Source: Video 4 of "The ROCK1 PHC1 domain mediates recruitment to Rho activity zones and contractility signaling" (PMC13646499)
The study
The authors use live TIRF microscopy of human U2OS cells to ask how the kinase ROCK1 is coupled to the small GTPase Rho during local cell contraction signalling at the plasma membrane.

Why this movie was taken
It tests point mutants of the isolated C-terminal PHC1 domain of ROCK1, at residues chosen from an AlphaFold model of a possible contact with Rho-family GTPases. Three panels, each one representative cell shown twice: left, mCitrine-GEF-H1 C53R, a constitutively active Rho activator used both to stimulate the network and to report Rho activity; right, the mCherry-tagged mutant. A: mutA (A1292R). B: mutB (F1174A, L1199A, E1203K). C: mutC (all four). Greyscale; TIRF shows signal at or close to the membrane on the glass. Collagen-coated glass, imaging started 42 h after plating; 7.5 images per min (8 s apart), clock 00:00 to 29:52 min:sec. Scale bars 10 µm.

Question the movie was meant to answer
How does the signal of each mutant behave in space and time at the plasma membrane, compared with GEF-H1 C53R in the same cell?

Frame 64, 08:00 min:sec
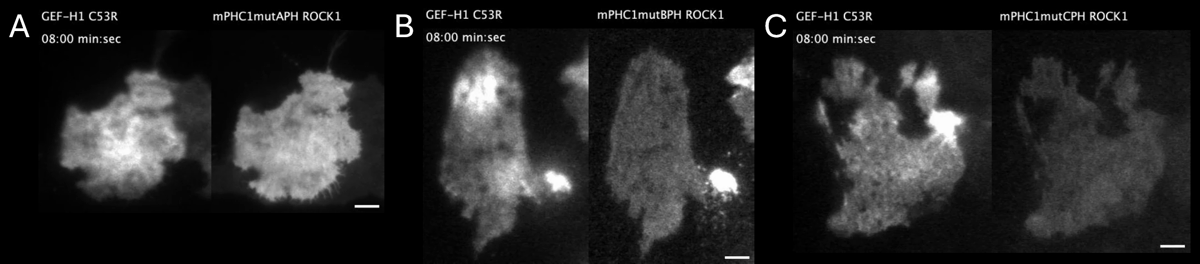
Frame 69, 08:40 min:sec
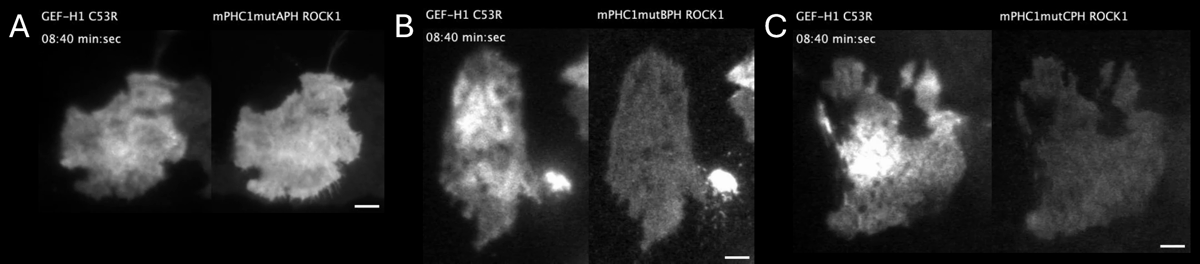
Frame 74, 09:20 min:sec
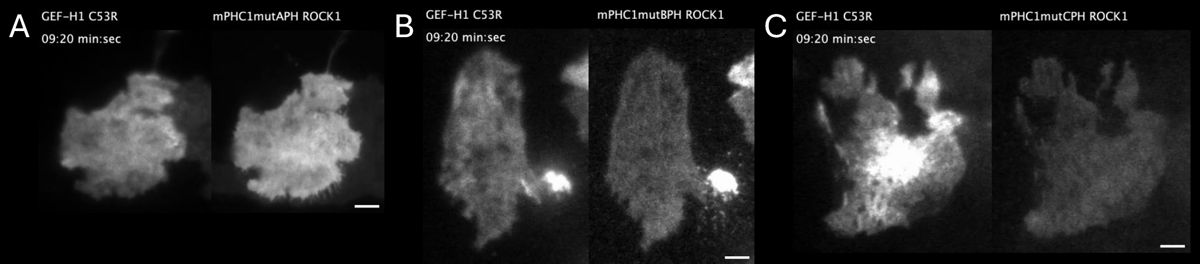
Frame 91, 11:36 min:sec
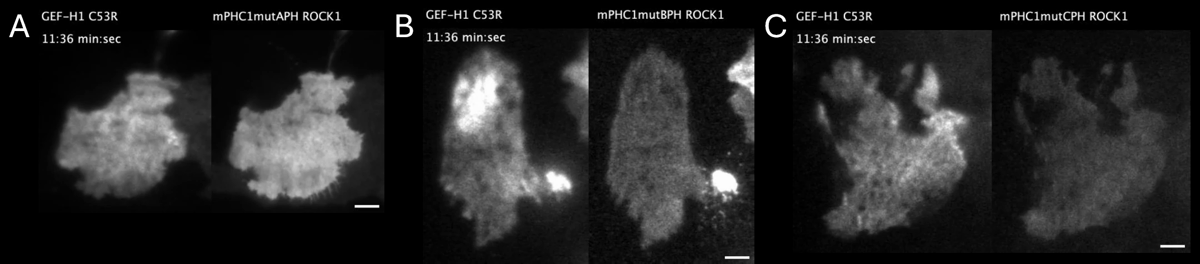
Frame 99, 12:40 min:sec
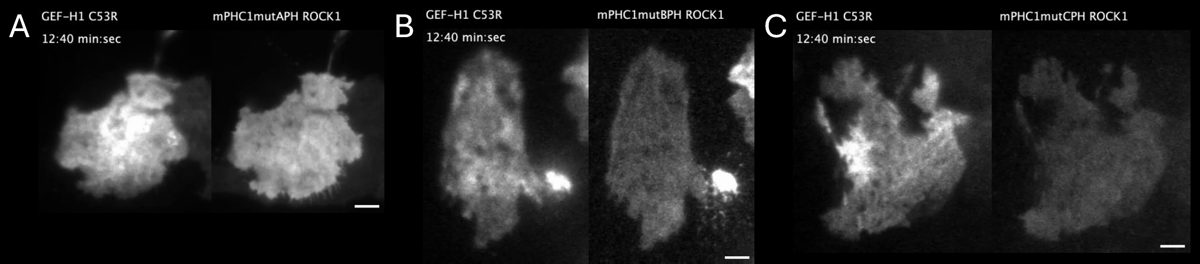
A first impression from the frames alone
Cell-wide shutdowns recur about every 4.3 min, above a faster local rhythm. Beyond the 2-3.5 min local refiring in the notes, cell C repeatedly returns to near rest over most of its membrane: about 07:20 (except the lobe), 11:12, 15:36, 20:32, 24:48 and 28:56. The intervals are roughly 3:52, 4:24, 4:56, 4:16 and 4:08. Between most shutdowns the cell launches a wave from the margin or far end and then often a second pulse about 2 min later. This looks like a slow collective cycle made of a forward pulse and an echo. An excitable sheet with only local memory need not reset all over the cell. Inferred candidates are cell-wide depletion of GEF-H1, cortical tension acting as a global inhibitor, or repeated synchronisation by wave collision. The shutdown times were read by eye from few cycles.

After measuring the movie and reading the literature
Whole-cell Rho pauses, with waves echoing to the margin
In one cell, bursts of Rho-activator signal recur about every four minutes, and in four of seven bursts a second flash returns from the still-active centre to the left margin before the cell falls quiet; why it returns is untested.

What could not be tested comes first: the movie has no perturbation and no myosin, tension or soluble GEF-H1 signal, so every statement about cause is inference from seven bursts in one cell.

Cell C does go quiet and flare again as a whole. Its GEF-H1 signal has a spectral peak at 4.29 min and an autocorrelation of 0.50 at 4.27 min. Troughs are 2.5-5.2 min apart, mean 4.0, CV 0.26. This is not a focus effect, because mCherry in the same cell stays flat. Rests are deeper than independent local pulses would give, but their timing is barely more regular (p 0.04-0.08). Frozen frames in panel C exaggerate how suddenly bursts end, though each hides only 8 s.

The claimed hierarchy, a slow collective cycle above a faster local rhythm, does not hold. Of 75 small regions, 49 peak at 4-5.5 min like the whole cell and only 10 below 3 min. The fast rhythm is mainly at the left margin, which fires 12 times to the centre's 7. Whole-cell rhythms also occur in cells A and B and in 5 of 14 cells of other movies, so collective pulsing is ordinary in this strongly stimulated network.

The "forward pulse and echo" is the more interesting part. In 4 of 7 bursts a wave leaves the margin, the centre stays on while the margin goes dark, and a second pulse moves back leftward. The direction survives changes of band and strip width, though in one burst it is nearly simultaneous. One burst has a second pulse running the other way in that test. Two have none, and there the centre was on for 0.9-1.3 min rather than 1.6-1.9 min.

The simplest account is uneven excitability: a fast-recovering margin is relit by a long-active centre, after which everything is refractory and the cell rests. A global inhibitor is not needed and not excluded. GEF-H1 depletion is already proposed for this network (PMC7710677), but signal in an inert flap did not fall. A margin pacemaker with 2:1 block remains the main rival.

The echo is not shown to be general. A direction test finds it in cell C (8 outward, 1 inward cluster) but finds no net direction in 11 other cells (11 outward, 9 inward). A simpler re-firing count failed even in cell C.

The paper reports pulses, waves and pulse frequency; the passages read do not describe rests or echoes, and its figures were not available. The opened supplement shows blots only. The useful next test is to lengthen or shorten the centre pulse and see whether the echo appears or vanishes.

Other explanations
(1) The margin is an independent pacemaker of about 2.1-2.3 min and the refractory centre follows every second beat (2:1 block), about 25%. For: burst 1's second pulse runs inward and dies; margin period about 2.3 min. Against: in 4 of 7 bursts the second pulse starts on the centre side. Untested: no pacing or margin isolation.
(2) Cell-wide exhaustion of soluble GEF-H1 (long-range inhibition already proposed by Kamps et al.), about 12% as main cause. For: in one band the centre turns off over x within about 8-16 s in echo bursts, soon after the margin relights. Against: block-wise off-times are not generally tighter than on-times; GEF-H1 in the inert upper-left flap does not fall during bursts (r = 0.12, p = 0.23, +1.4%), though haze could hide a small fall.
(3) Cell-wide tension, about 5%: not testable.
(4) Focus, lamp or splice artefact, <2%: against it, mCherry and the clock.
(5) Chance overlap of independent local pulses, <2%: rejected for synchrony (0 of 500 surrogates), not firmly for regularity.

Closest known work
Nearest: PMC7710677 (Kamps et al. 2020), opened at keyword passages and Discussion. Same: same lab, U2OS, Rho/GEF-H1/myosin network, limit-cycle oscillation, recurring waves, waves that merge, annihilate and change direction, GEF-H1 depletion as long-range inhibition, myosin as slow local inhibitor. Left as new: a repeated return from centre to margin followed by whole-cell rest, not in the passages read.
PMC11966648 (RSOS 2025), opened: model of this network with oscillation and travelling fronts; theory only, no uneven sheet or echo in passages read.
PMC11378911 (Sci Adv 2024), opened: excitable Rho pulses and waves with myosin feedback at retracting edges of endothelial cells; no echo found.
PMC4637010 (cardiac phase-2 re-entry), abstract only: formal parallel, other system.
Graessl et al. 2017 (JCB), cited in these papers, was not found by the search and not read.

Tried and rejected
Separate slow cycle: local and whole-cell spectra share the peak. Synchronous off-time as a sign of a global inhibitor: one band only, not block-wise. Depletion from the inert flap: no fall; other sites were positive from blur or belonged to the active sheet. Count of bridged re-fires: fails its positive control, unused. Direction test: finds cell C (8 vs 1) but no net direction elsewhere (11 vs 9). First kymographs ignored panel-specific frozen frames; rebuilt on the clock. Cell mask in a check included haze; tightened afterwards. 8B crop was wrong in checks, corrected in a check. Cell-area change versus burst: lag correlations <= 0.07.

